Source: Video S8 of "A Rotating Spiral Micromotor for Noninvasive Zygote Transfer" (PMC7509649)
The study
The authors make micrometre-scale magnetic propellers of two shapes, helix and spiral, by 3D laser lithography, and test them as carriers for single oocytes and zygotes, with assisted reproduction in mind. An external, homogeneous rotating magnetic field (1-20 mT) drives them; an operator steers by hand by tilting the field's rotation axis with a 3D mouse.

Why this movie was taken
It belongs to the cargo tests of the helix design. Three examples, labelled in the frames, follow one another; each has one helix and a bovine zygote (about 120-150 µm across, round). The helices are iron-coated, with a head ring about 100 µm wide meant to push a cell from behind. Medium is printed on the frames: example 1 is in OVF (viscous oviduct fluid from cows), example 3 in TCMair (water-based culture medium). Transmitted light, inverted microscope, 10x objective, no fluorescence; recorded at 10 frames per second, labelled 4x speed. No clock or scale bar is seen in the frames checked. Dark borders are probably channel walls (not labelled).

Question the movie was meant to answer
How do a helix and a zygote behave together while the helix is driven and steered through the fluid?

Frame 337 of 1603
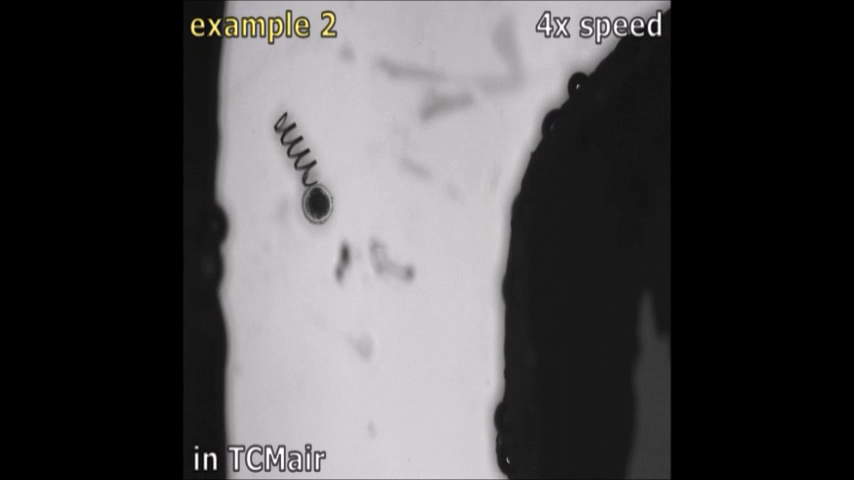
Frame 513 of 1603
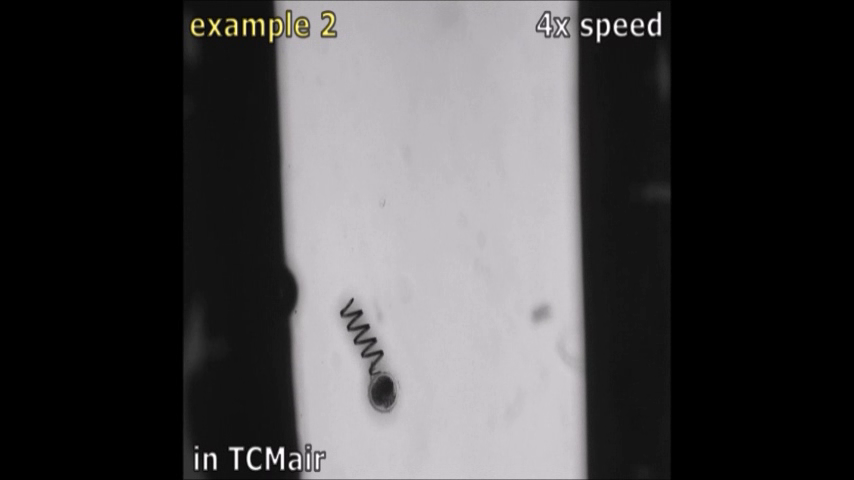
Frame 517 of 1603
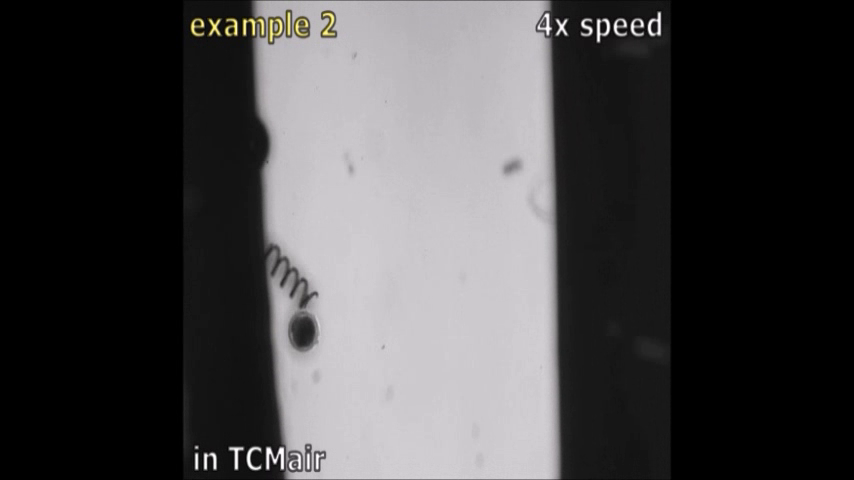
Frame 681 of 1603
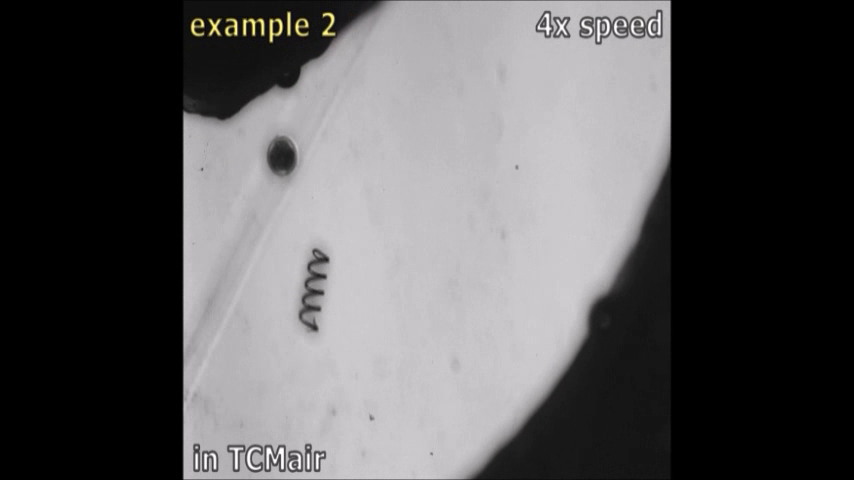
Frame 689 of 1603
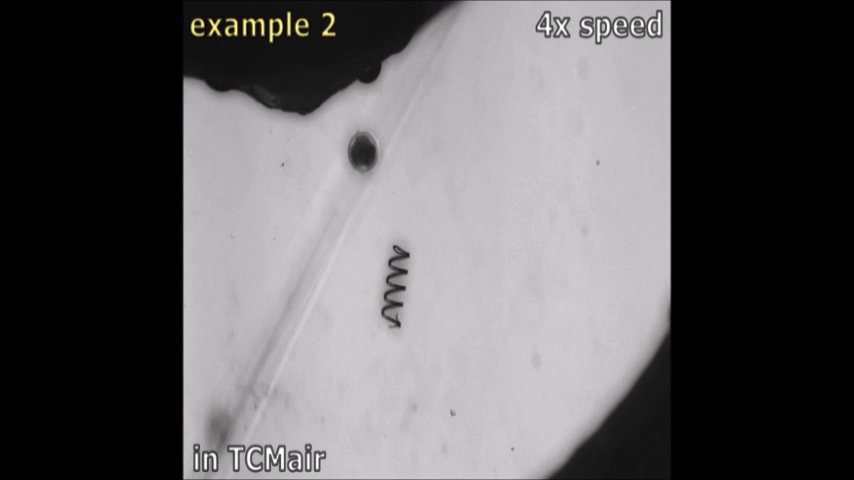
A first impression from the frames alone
The zygote may co-roll with the helix, which would explain why it is not lost during strongly crabwise travel. Seen: the pair travels along a path about 20-40 degrees or more off the helix axis (50-70 degrees in the fast run before 1161), yet the cell stays at the tip for tens of diameters. Simple pushing along the axis should let an unclamped cell slip off sideways. Its cytoplasm pattern keeps changing during transport and holds steady at rest. Inference: the spinning head may turn the zygote about roughly the same axis, so that the cell also rolls sideways on the floor, to the same side as the helix. Two bodies drifting together need no clamp. The notes treat cell rolling and helix drift as separate facts; this links them and predicts the axis about which the cell rolls.

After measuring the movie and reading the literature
Egg pushed sideways by helix: co-rolling not shown
A magnetic corkscrew pushing a cow zygote travelled well off its own axis to the same side in all 19 stretches measured (two corkscrew-zygote pairs), and the cell turned on the way, but no turning about the corkscrew's axis could be shown, so why the cell stays on is not settled.

The deciding test could not be run: only every third frame was readable, so the zygote's roll axis is not measured, and carriage well above the floor was not available. What follows concerns two helix-zygote pairs.

The motion is real. After correcting a 1.33-fold stretch and stage movement, the path lies to the right of the helix heading in 19 of 19 carriage runs, by medians of 17-57 degrees; one run (890-921) is weak, with 67% of intervals to the right. The longest (337-513) covers about 43 cell diameters at 30 degrees. Retention is partly a matter of selection, since only coupled intervals count and the cell was lost several times. The paper already reports that helices near the floor roll and drift sideways, and that cells are often lost.

The cell turns. Its pattern is almost unchanged between kept frames at rest (0.95-0.98) and falls to about chance during most carriage. Whether it turns about the helix axis is undetermined. A search that recovered a synthetic 60-degree turn placed none of three run peaks on that axis, but an earlier, weaker map did so in one run (z 2.8), and large turns would be missed. In 1099-1120, among the most crabwise stretches, seven consecutive pairs kept a similarity of 0.48-0.87 while the cell moved over two radii each time. Taken plainly, the cell turned little and was still held. It is one run, chosen after the fact, with focus starting to drift, and whole turns between samples cannot be ruled out.

A seat may explain the hold. On average the cell sits near the helix axis, with a small trailing bias (15 of 19 runs). A 100 um ring behind a 120-150 um sphere resists pushes up to about 42-56 degrees by geometry alone, so the premise that an unclamped cell must slip off at 20-40 degrees is doubtful. This is inference: contact is not visible, and 5 of 19 runs exceed the limit from pixel sizes (41 and 50 degrees), so suction through the lumen or friction must help there.

One result speaks against a simple floor-rolling account: lone helices did not keep to the right (five stretches from +25 to -16 degrees; -14 degrees in Video S4), though their heading was assigned from motion.

The sight is confirmed and mostly known; the linking idea is not supported and not excluded. The nearest paper is the source itself; two others opened by passages did not report the roll axis of a pushed cell. Full-rate frames of a marked zona would settle it.

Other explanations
1) Co-rolling about the helix axis (first reader), about 15%. For: the cell turns in most carriage; same-side drift in 19 of 19 runs; a first, weaker map in 1186-1372 peaked at axis 0, omega 70 (z 2.8). Against: the better-controlled search put 0 of 3 run peaks on axis 0: z 3.5 at 120 deg, 2.5 at 90 deg, 3.0 at 90 deg, permutation p 0.018, 0.16, 0.042; in 1186-1372 axis 0 reached only z 2.1. Example 2 maps are nearly as high at several axes, so the axis is undetermined rather than excluded. In 1099-1120 the cell seems to turn slowly. Turns above 80 deg or whole turns per kept frame would be missed. 
2) Rolling along the path like a pushed ball, about 15%. For: path-frame peak at 90 deg in 337-513 (z 3.8, p 0.01), and 22.7 px per interval over a 15 px radius would be about 87 deg. Against: 1 of 3 runs; the others peaked at 30 and 60 deg (p 0.03, 0.36). 
3) Suction alone, about 10%. For: the paper's flow model, and 15 of 19 offsets on the trailing side. Against: offsets are small. 
4) Another cause or a mix, about 10%.

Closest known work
Nearest: PMC7509649 (source, opened): same side drift, rolling and lumen suction. Left as new here: the crab angle with cargo (19 runs, 2 pairs), the cell's mean place on the axis, and how its pattern changes; the mechanism is not new knowledge. 
PMC6190376 (opened by passages): helical swimmers push droplets and carry single cells, with wobble and wall friction discussed; the passages read gave no cell roll axis or crabwise retention. 
PMC4726319 (opened by passages): helical robot with rolling, swimming and spintop modes; cargo orbits in a vortex, not seated on the tip. 
PMC9586970, PMC10290129 (title and opening only): magnetic spheres that roll on walls; here the cell is not magnetic.

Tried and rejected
Raw-pixel angles were rejected because of the 1.33 stretch. The first pattern correlation used the example's average profile and was inflated by defocus in 1132-1144 (0.85); each frame's own radial mean and tilt were then removed (0.49). A first rotation map with one random null gave shifting peaks (axis 45, 60, 0, 30), one of them at axis 0 as the first reader predicts; it was redone with a mean-subtracted pattern, permutation test and synthetic control. That control uses the same sphere model and a stronger signal than the real pairs (mean similarity at the peak 0.07-0.13), so a miss in the real data is weak evidence. Zona specks are visible in some frames but were not traceable at every third frame. 'Cell still while helix spins' could not be tested: in most rest intervals the helix is nearly still too (0.94-1.0). Video S8 at full rate was not available.

